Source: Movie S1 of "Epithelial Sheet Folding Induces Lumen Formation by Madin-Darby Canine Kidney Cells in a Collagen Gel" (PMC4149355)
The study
The authors grow Madin-Darby canine kidney (MDCK) epithelial cells as flat sheets on a soft type I collagen gel, cover them with a second layer of collagen gel, and follow what the cells do between the two layers. Elsewhere they test adhesion, motility, cell polarity and substrate stiffness.

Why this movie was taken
It is part of the basic description of the overlay culture, with no inhibitor or other treatment mentioned. Cells were seeded on 1.6 mg/ml collagen gel, usually cultured for 4 or 5 days, then overlaid with an equal volume of collagen solution that gelled for 30 min at 37°C. Single-panel phase contrast, 10× objective, seen from above; no fluorescent marker. One whole colony is in view, and part of another at lower left. According to the methods, imaging began right after the overlay procedure, with an image every 5 min; 1 s of video is 150 min of real time. No clock or scale bar is visible in the first and last frames.

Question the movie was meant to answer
What, if anything, changes in the shape, edge and interior of an epithelial colony over time after it is covered with collagen gel?

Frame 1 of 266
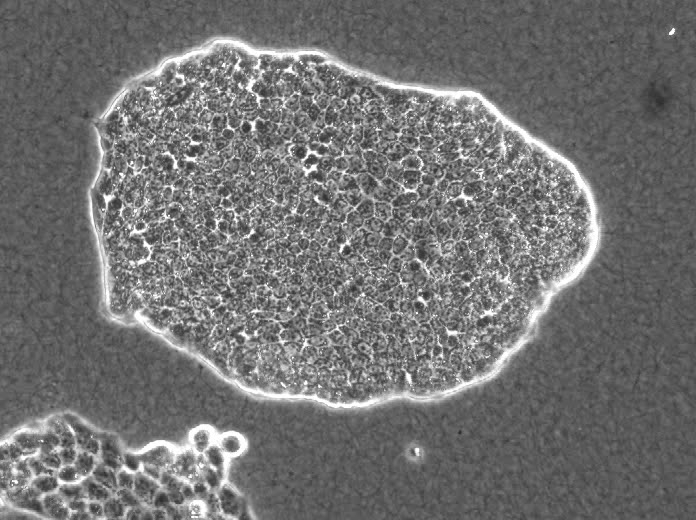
MDCK cells are kidney tubule epithelial cells that bind neighbours through E-cadherin junctions, seal the sheet with tight junctions and normally keep two distinct faces: a basal side gripping collagen through integrins and a free apical side facing the medium. The overlay removes that asymmetry by placing collagen against the apical face too, and it gives cells at the colony rim matrix above as well as below. The experiment asks whether the sheet keeps its organisation once its free surface is gone; in other work, MDCK cells embedded in collagen or Matrigel put their basal face against the gel and enclose an apical lumen (PMC4231087), with β1 integrin signalling orienting the apical surface (PMC3399788).

Just after overlay, the main colony is still a cohesive island. Its cells are small and tightly packed in a cobblestone pattern, as expected after days of growth on soft gel. Its margin is continuous and gently scalloped, with a notch at the lower-left corner and a strong phase halo suggesting a thick, rounded-up edge, probably held in by junctional and actomyosin tension; no broad lamellipodia or escaping cells are evident. Scattered bright seams between darker cells may be loosened contacts or small fluid-filled gaps, but phase contrast cannot show whether any are lumens. The neighbouring colony has larger, more clearly outlined cells and a few rounded ones at its rim, so the two colonies do not start in identical states.

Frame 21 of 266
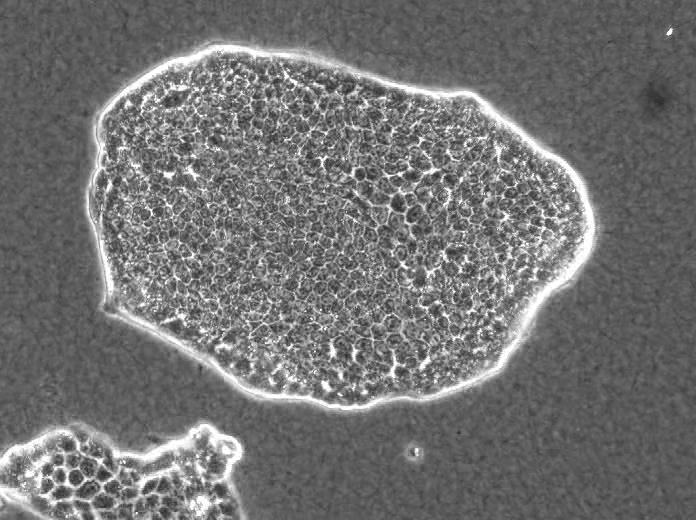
Over the first 100 minutes or so under collagen, the main colony stays cohesive and tightens its outline rather than spreading. Its upper margin draws in slightly and loses its small bumps, and the notch at the lower-left corner straightens early on. A contractile actomyosin cable linked through cell junctions could do this, although settling of the new gel may contribute.

Inside, the sheet is remodelling. Many of the first bright seams on the left close, others open near the lower margin, and larger, more sharply outlined cells become prominent right of centre. This turnover argues against the original seams being established lumens; they are more likely temporary gaps as neighbours shift or change height. Phase contrast cannot tell cell movement from shape change here, or show whether polarity has changed.

In the neighbouring colony, the rounded rim cells are drawn into the margin, which becomes thicker and more strongly outlined. Neither colony sends out invading cells.

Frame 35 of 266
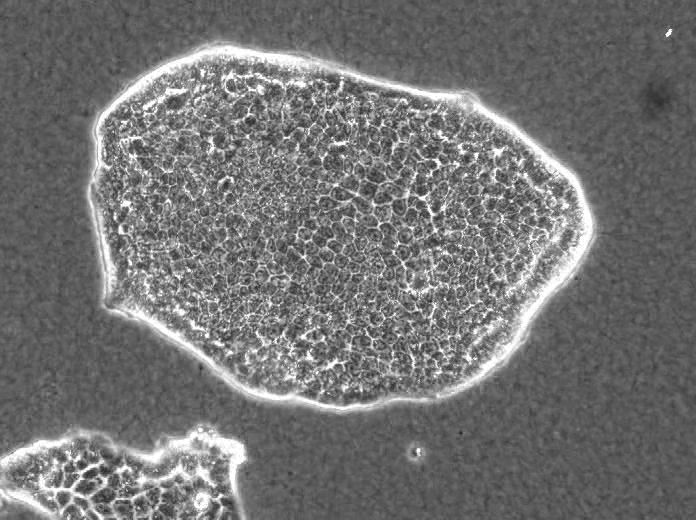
The colony is now reorganising just inside its rim while its outer boundary stays almost fixed. Between about 100 and 170 minutes, rim cells along the upper-left and right to lower-right flanks gradually form a band bounded inwardly by a bright, broken line parallel to the margin. That geometry suggests a step in tissue height: peripheral cells are probably thickening, piling up or starting to bend over the sheet, now that they have collagen above to grip and pull on. Phase contrast from above cannot separate these options, and fluid-filled clefts could also produce the line.

In the interior, most of the gaps near the lower margin close, and the patch of large cells right of centre becomes less distinct from its neighbours, so the cells keep adjusting contacts or height without losing cohesion.

The neighbouring colony's rim broadens further and its prominent rounded cell merges into the thick edge, while small blebs appear nearby. No cells migrate out into the gel.

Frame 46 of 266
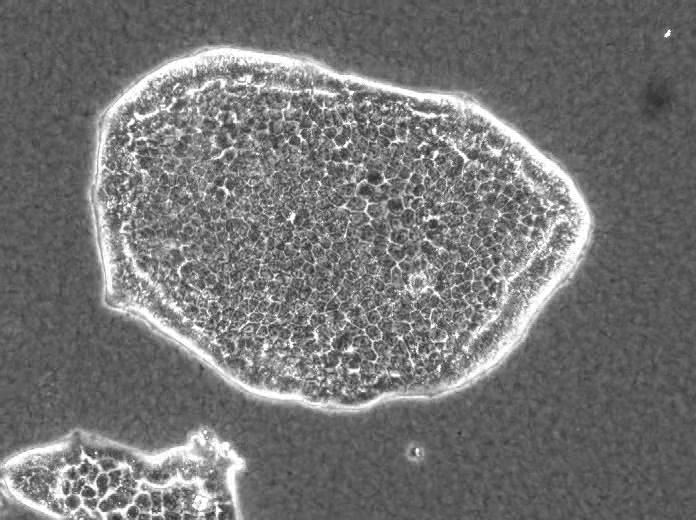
The rim of the main colony now appears to be advancing inward as a collective front. Between about 170 and 225 minutes, the scattered segments of the inner line lengthen and join, and a new stretch forms along the lower-left flank, so the band follows most of the perimeter except the bottom margin. The line moves inward by roughly a cell or two along the upper-left and lower-right flanks while the outer edge barely shifts, widening the band. This favours rim cells folding or crawling over their neighbours beneath the overlay, probably by integrin-based traction on the new collagen with junctions keeping them together. It weakens the fluid-cleft idea, though inward-spreading thickening remains possible.

The interior stays cohesive. Right of centre most seams dim to a more even cobblestone, but a few dark cells keep bright borders. Below them, one dark cell gains a granular bright ring and starts to stand out as a round body, perhaps rounding up to die or be extruded apically.

The neighbouring colony behaves similarly: a granular band spreads inward from its upper margin, leaving a smaller area of distinctly outlined cells. Its upper edge sharpens into a point, but no cells leave.

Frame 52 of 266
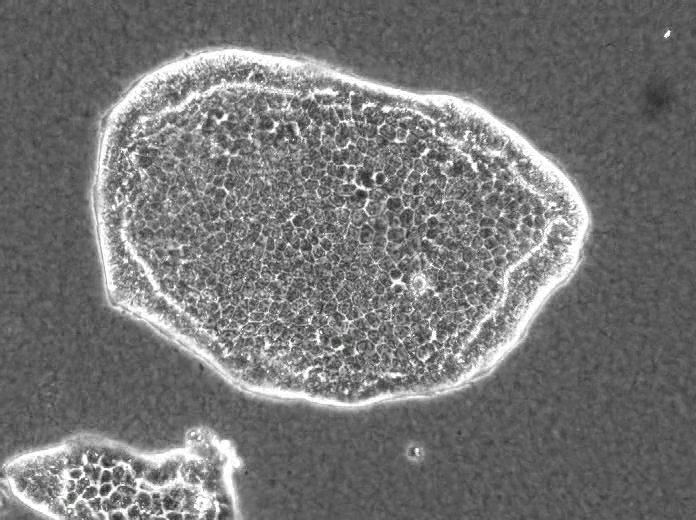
The advancing rim is becoming better coordinated. From about 225 to 255 minutes, its inner edge gains more continuity than ground. Along the upper-left flank, jagged pieces fuse into one smooth line that shifts inward by about a cell, and the lower-left stretch sharpens into an unbroken curve. Separate gaps or clefts would be unlikely to align this way. Rim cells joined by cadherin junctions, perhaps sharing a supracellular actomyosin cable, could even out faster and slower segments while pulling on the overlay. The far-left side remains fragmented and the lower-right front barely moves, so progress is locally variable.

Near the bottom margin, a few short inner segments appear, possibly the rim's first step there, while small irregularities in the outer edge smooth out under probable tension.

Inside, contacts open around a few cells near the upper-left front and right of centre, perhaps as cells round up or are strained, but the sheet holds together. The neighbouring colony's pointed upper edge becomes blunt, so it was not an invasive protrusion.

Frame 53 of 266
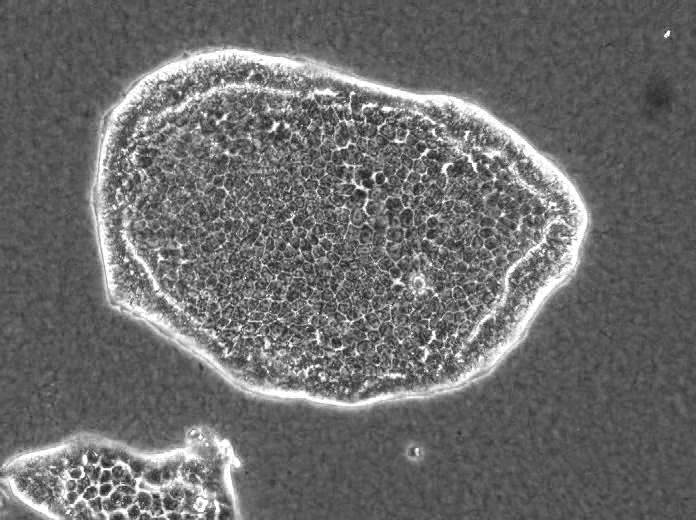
Over these five minutes the inward-moving rim makes no clear progress: its inner line keeps nearly the same shape and position along the upper-left, lower-left and lower-right flanks, and the outer margin holds. An advance of only a few cell widths over hours would be hard to detect in one interval, so this does not show that the rim has stalled.

The interior cells change faster. Several bright openings behind the upper-left front shrink or change shape, and the one beside a dark cell right of centre narrows. Meanwhile, seams brighten just inside the lower-left front and near the upper-right flank, while the cluster near the centre persists. The contact openings noted earlier near the upper-left front therefore look mostly short-lived. Fluctuating actomyosin tension, or small shifts in cell height or trapped fluid, could explain them, though slight focus changes may contribute. The sheet remains cohesive, and there is no sign yet of stable lumens.

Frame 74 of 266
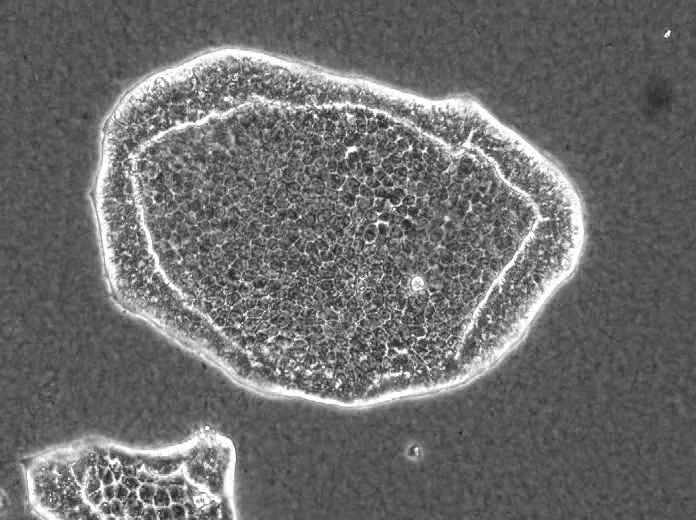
The rim has become an almost complete inward-moving ring. Between about 260 and 365 minutes, the fragmented far-left segments join the upper-left and lower-left fronts at a sharp corner. Gaps open between cells just ahead of that corner around 310 minutes, then close as the front becomes continuous, perhaps because the joining segments strain the cells beneath or ahead of them.

The band widens along most flanks while the outer margin barely moves, and cobblestone outlines are replaced by granular texture as it passes. Cells folding or crawling over the sheet as a connected layer would do this, probably by pulling on the overlay, though phase contrast cannot prove two layers. The bottom front remains patchy.

On the upper-right flank, a short radial seam appears late beside a bump in the outer edge, possibly a pucker where neighbouring rim segments converge.

The neighbouring colony's left tip retracts and blunts, its ragged upper corner smooths, and inner front lines sharpen. Its rim also turns inward without releasing cells.

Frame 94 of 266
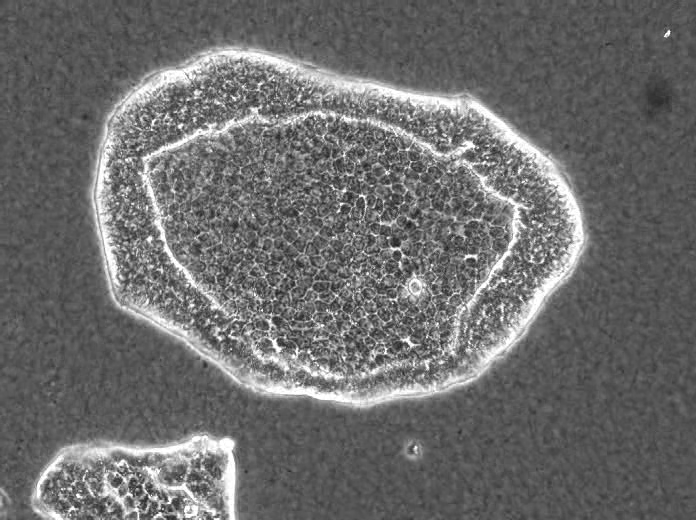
The inward-moving rim is now close to a full circuit: between about 365 and 465 minutes, the patchy bottom segments link up and join the right flank, leaving one break at lower left where front and gaps are still mixed. The front gains roughly one or two cell widths on most flanks, and the sharp corner at the right end blunts. About half of the colony's area is now behind it. The outer margin still barely moves, and the round body in the interior stays almost in place. The rim is therefore probably covering the sheet rather than squeezing it inward, which further supports folding or crawling under the overlay.

Gaps right of centre enlarge and then narrow. One just ahead of the far-left corner shrinks as the front approaches, while others open late beside the lower-left break, consistent with transient strain on contacts rather than stable lumens. The upper-right seam persists as the outer bump flattens.

In the neighbouring colony, the left tip retracts further and granular texture replaces much of the remaining cobblestone, suggesting its visible part is nearly covered.

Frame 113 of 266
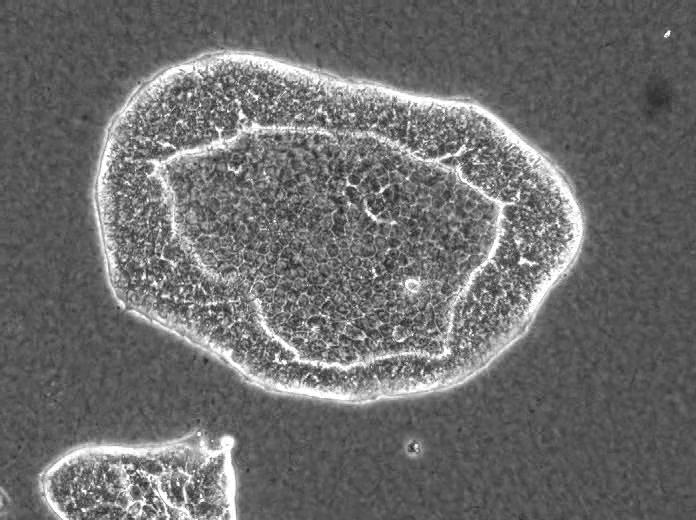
The connected rim keeps closing over the sheet, and its shrinking inner perimeter may now be puckering the new layer. Between about 465 and 560 minutes the front gains roughly one to two cell widths on most flanks, while the outer margin draws in only slightly and the round interior body barely moves. At lower left, the last break in the circuit closes: fresh front forms inward of the gaps there, which disappear behind it, and the two segments meet by about 530 minutes but end offset, suggesting unequal speeds.

Branched seams now trail behind several corners and appear within the band. They may be folds where converging cells crowd together, or fluid-filled clefts between layers; whether any become lumens is untested.

Ahead of the front, gaps right of centre close, while a curved chain of contacts opens nearer the upper centre and lengthens, perhaps under local tension.

The neighbouring colony loses its remaining cobblestone to granular texture crossed by branching seams, consistent with its visible part being nearly covered.

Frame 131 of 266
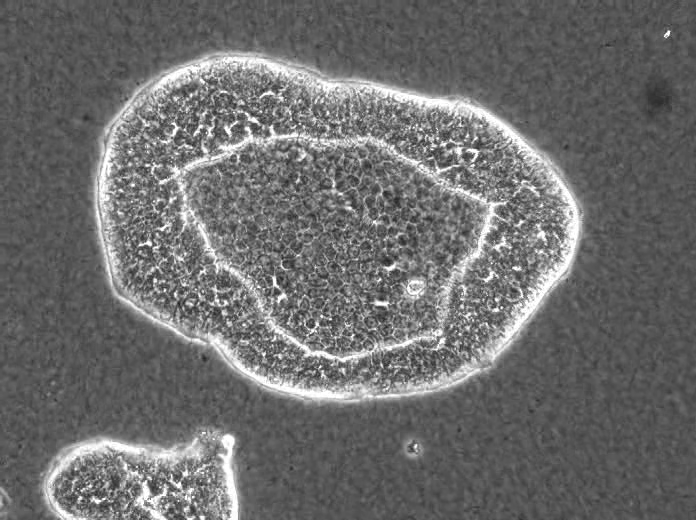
The folding rim keeps covering the sheet, and the outer margin, which has been drawing in slowly all along, now starts to dent. Between about 560 and 650 minutes, the lower-left segments lose their offset and merge into one continuous diagonal front, while most flanks gain about a cell or two. Straight stretches between persistent corners suggest tension along linked rim cells, probably actomyosin-based, between slower points. Shallow indentations form in the lower-left and later the upper outer margin, and the colony's footprint is now about a tenth smaller than at the start, probably because the covering layer pulls its edge inward, though uneven grip on the collagen could contribute.

Within the band, the long upper-right seam breaks into short branches and similar seams multiply elsewhere. That seam was therefore not a stable fold; shifting contacts or small clefts fit better, and lumens remain unproven. Ahead of the front, the chain of openings lengthens and then fades, while gaps open at lower left and beside the round body.

The neighbouring colony's upper margin also indents as its seams gather into fewer, broader clefts.

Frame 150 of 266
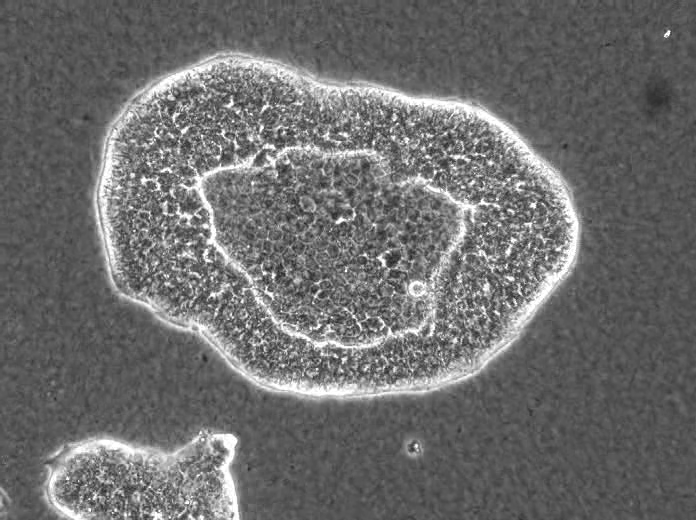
The rim keeps closing over the sheet, gaining about one to two cell widths on most flanks between about 650 and 745 minutes, but its upper front loses continuity. From about 710 minutes, a step and then a faint gap interrupt the upper-right front, while a kink forms around a dark, rounded cell at upper left. Contacts had opened around dark cells just ahead of that kink earlier, so cells there may resist the passing layer. At the gap, linked rim cells may have slipped apart or flattened enough to lose contrast. The segments on either side still advance, so each probably generates its own traction rather than depending on an unbroken cable.

New seams ahead of the bottom front change shape without settling into lumens. The round body barely moves as the right front nears it, again favouring covering over squeezing. The lower-left outer indentation deepens slightly.

In the neighbouring colony, the broad clefts mostly disappear into granular texture, so they were transient. Small points form at its left tip, but no cells detach.

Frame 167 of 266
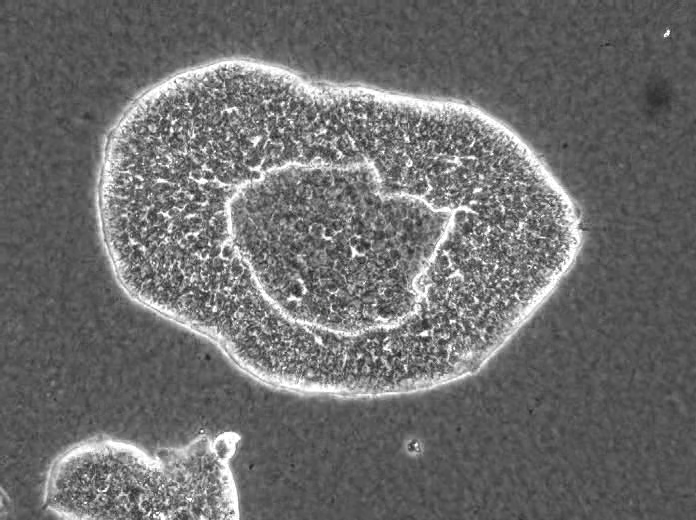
The rim repairs its broken stretch and keeps closing over the sheet. Between about 745 and 830 minutes, the upper-right gap fills within roughly the first 45 minutes, leaving a continuous but stepped front, and the upper-left kink smooths out. Rim cells probably re-established contact across the gap, so the break did not stop collective movement. The left corner advances fastest, by roughly two to three cell widths, and rounds off, trailing a branched seam where converging cells probably crowd together.

The right front reaches the round body, bends around it and begins to engulf its outline. The body barely moves, so it is an obstacle being passed, stronger evidence for covering than for squeezing.

The outer margin yields further: its top draws in slightly and its right end becomes pointed, consistent with tension from the covering layer. Interior gaps still open and close without becoming stable lumens.

In the neighbouring colony, the upper indentation deepens and a rounded, bleb-like bulge protrudes at the corner, still attached.

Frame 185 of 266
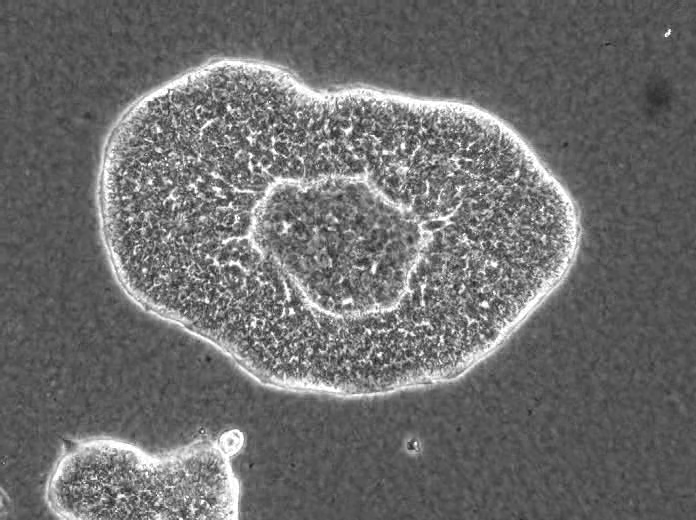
The covering layer keeps converging on the colony centre, and by about 920 minutes the uncovered island has lost roughly a third of the area it had at 830. All sides advance, and the upper-right step straightens into a slope as the front becomes a more compact polygon. Tension shared along the front could smooth it like a purse string, alongside traction on the overlay. The round body's outline disappears as the right front passes over it, again fitting covering.

Seams now radiate outward from the left and right corners, as expected if rim cells crowd together along a shortening perimeter. The right seam briefly reaches toward the outer tip, then shortens and branches, so it is a changing fold or cleft, not a proven lumen.

The upper outer indentation sharpens and then broadens, while the lower-left dent and right-hand point smooth out; those two deformations were temporary.

The neighbouring colony's bulge rounds up at its corner, still touching, perhaps as a cell being extruded. A small spike appears at its left shoulder.

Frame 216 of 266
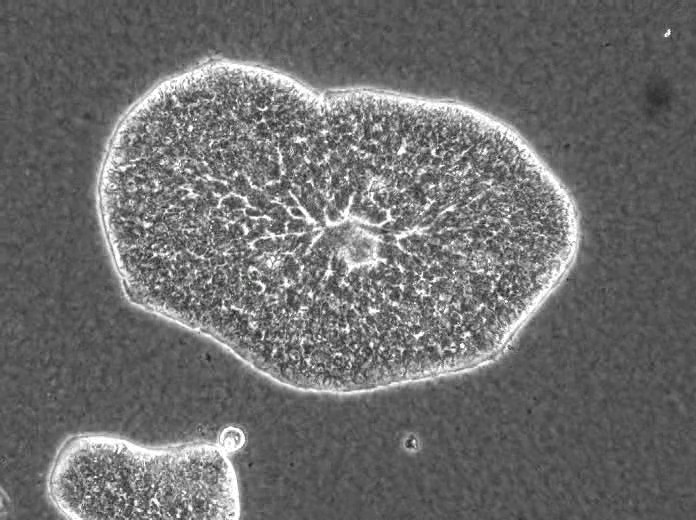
The covering layer has almost sealed over the main colony: between about 920 and 1,075 minutes, more than nine-tenths of the remaining uncovered island disappears. The front is now moving faster, about a cell width every 35 minutes against one in roughly two hours early on, so area is covered at a nearly steady rate although the advancing edge is much shorter. The left front travels farthest. Its narrow upper-left corner pinches shut as the edges on either side meet, leaving a compact polygon that shrinks to a small hazy patch. Local zipping by new cell contacts probably adds to traction and purse-string tension there.

Seams lengthen and branch into a star around the closing point, persisting where the corner vanished. This supports crowding of rim cells into folds as their shared edge shortens, although clefts between layers remain possible. If the sheet has folded, the two layers' apical faces could now oppose each other, a geometry suited to a lumen, but phase contrast cannot show polarity.

The upper outer indentation sharpens into a notch and new corners form at lower left and lower right, consistent with uneven inward pull. The neighbouring colony absorbs its left spike and its indentation becomes shallower, while the rounded cell stays attached.

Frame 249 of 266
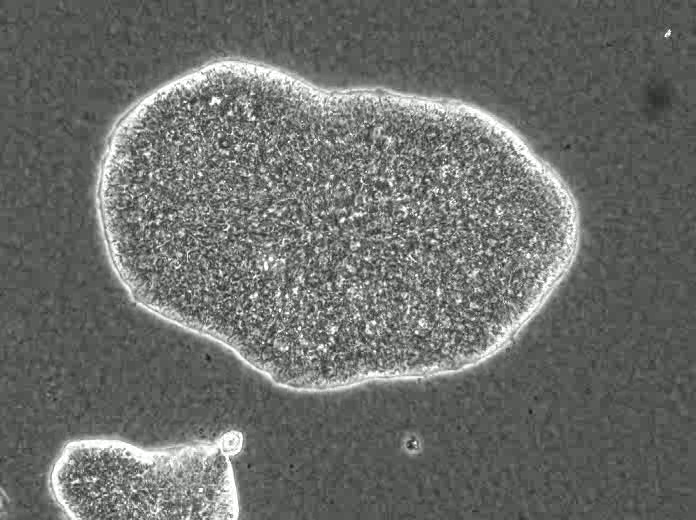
The covering layer seals and then smooths out its scar. The last uncovered patch closes by about 1,100 minutes, leaving bright seams that meet where the opposing rim cells converged. Those cells have probably formed new cadherin junctions, ending the free edge. The star then fades, its outer branches mostly first and its centre last: only a few thin lines remain at 1,160 minutes, and faint traces at 1,185. Crowded cells may be exchanging neighbours and evening out their height once the shrinking edge no longer gathers them. The seams were therefore temporary folds or clefts, not stable, open lumens, although a thin, flat lumen between layers would be hard to see.

The colony's footprint, which had been shrinking since the overlay, levels off around closure at about 85% of its starting area, and the upper notch relaxes into a shallow dip. Both would be expected if the converging layer stops pulling on the margin. A new corner at lower left and slight indrawing of the bottom margin show that the colony still deforms.

The neighbouring colony keeps its attached rounded cell, while its upper margin beside it turns hazier and dips unevenly.

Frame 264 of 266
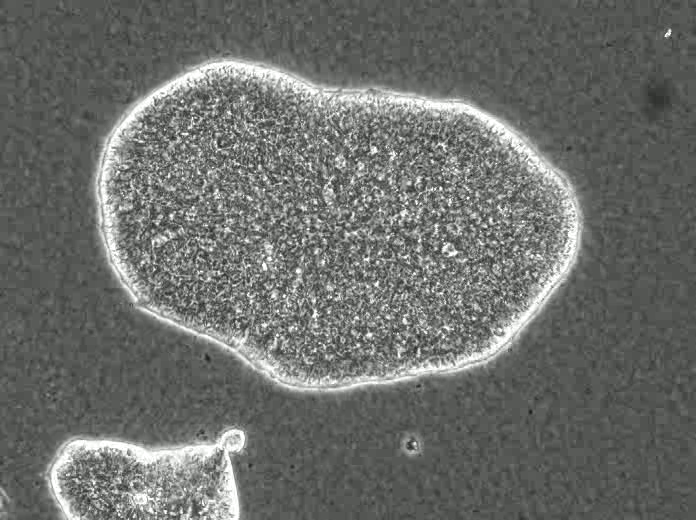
The main colony has settled into a closed, covered state: between about 1,240 and 1,315 minutes no free edge or star of seams returns, and its cells only make local adjustments. Small pale, rounded or elongated features appear in the interior, including one near the centre and a ring-like one right of centre in the last half hour. These could be cells rounding for division or death, or small fluid pockets. A bright cluster left of centre persists throughout, but nothing enlarges into an obvious lumen.

The outer margin evens out, with the upper dip and bottom irregularities becoming shallower, and the footprint no longer shrinks, as expected once the inward pull of closure has gone. A small point at the lower-left corner and a hazy bump further along that flank show that some local tension or cell crowding remains.

The neighbouring colony's upper margin sharpens. Its rounded cell changes outline, at times drawn out to a blunt point, but stays attached, so extrusion is unproven. Neither colony sends cells into the collagen, so the response remains collective rather than scattering.

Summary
MDCK cells hold together through cadherin junctions and grip collagen through integrins. Once covered, they reorganised collectively without scattering. In the first 100 minutes the colony's outline smoothed. Between about 100 and 225 minutes rim cells formed a thickened band whose inner edge began moving inward. Separate segments joined into a nearly continuous front, with the last lower-left break closing by about 530 minutes. The front crossed the cobblestone sheet and passed over a round body that barely moved, while the outer margin drew in gradually, taking about 15% off the footprint. Rim cells were therefore probably folding over the sheet, perhaps driven by traction on the overlay and a purse string. A break in the upper-right front appeared from about 710 minutes and was repaired by about 790. The last uncovered patch closed by about 1,100 minutes, when the footprint also stopped shrinking, and its star of seams had nearly gone by 1,185. The colony then stayed closed and fairly uniform to 1,315.

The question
The movie answers this partly. The changes in shape, edge and interior are clear: the outline becomes smoother and smaller, the edge generates a front that moves inward (frames 52, 113 and 167), and granular texture replaces the cobblestone (frame 264). Closure falls between frames 216 and 249. The neighbouring colony follows a similar course, though only part of it is visible and its visible area shrinks more. Phase contrast from above does not prove two cell layers, show their polarity or establish a lumen. The study's three-dimensional fluorescence movie (Movie S2) supports folding: in side view the rim of a covered sheet lifts and curls back within hours, and by about 13 hours an upper layer lies over the lower one. With no uncovered colony for comparison, this movie alone cannot show that the overlay caused the change. In the study's TGF-β1 movie (Movie S7), a covered sheet of flatter cells shows no coherent inward front in the part visible, so being covered may not be enough, though that sheet looks different from the start.

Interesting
1. If the final colony is two layers throughout, cells cover about 1.7 times the starting area although the footprint shrinks by about 15%. Rim cells may spread and thin, divide, or be fed by cells rolling up from below; the source is uncertain. Mosaic nuclear labels with confocal z-stacks and a division blocker would distinguish these.

2. The uncovered area fell at a nearly steady 4–5% of the original footprint per hour until the last minutes, so the front sped up from about a cell width in two hours to one in 35 minutes. A purse string that gains force as it tightens could do this, but so could a steady supply of cells from the rim. Colonies of different sizes, and laser cuts with myosin and traction imaging, would separate them; blocking β1 integrin would test dependence on collagen grip. The front also survived a local break with both sides advancing, so an unbroken ring seems unnecessary.

3. The closure seams vanished within about an hour and a half, without a visible open lumen. Cells may have rearranged to relieve crowding, or left a thin, flat lumen between layers. A cut sheet in Movie S3, captioned as lumen formation, also closes inward and leaves seams that fade, so fading does not rule a lumen out. Imaging podocalyxin, ZO-1 and E-cadherin in cross-section through and after closure would tell.

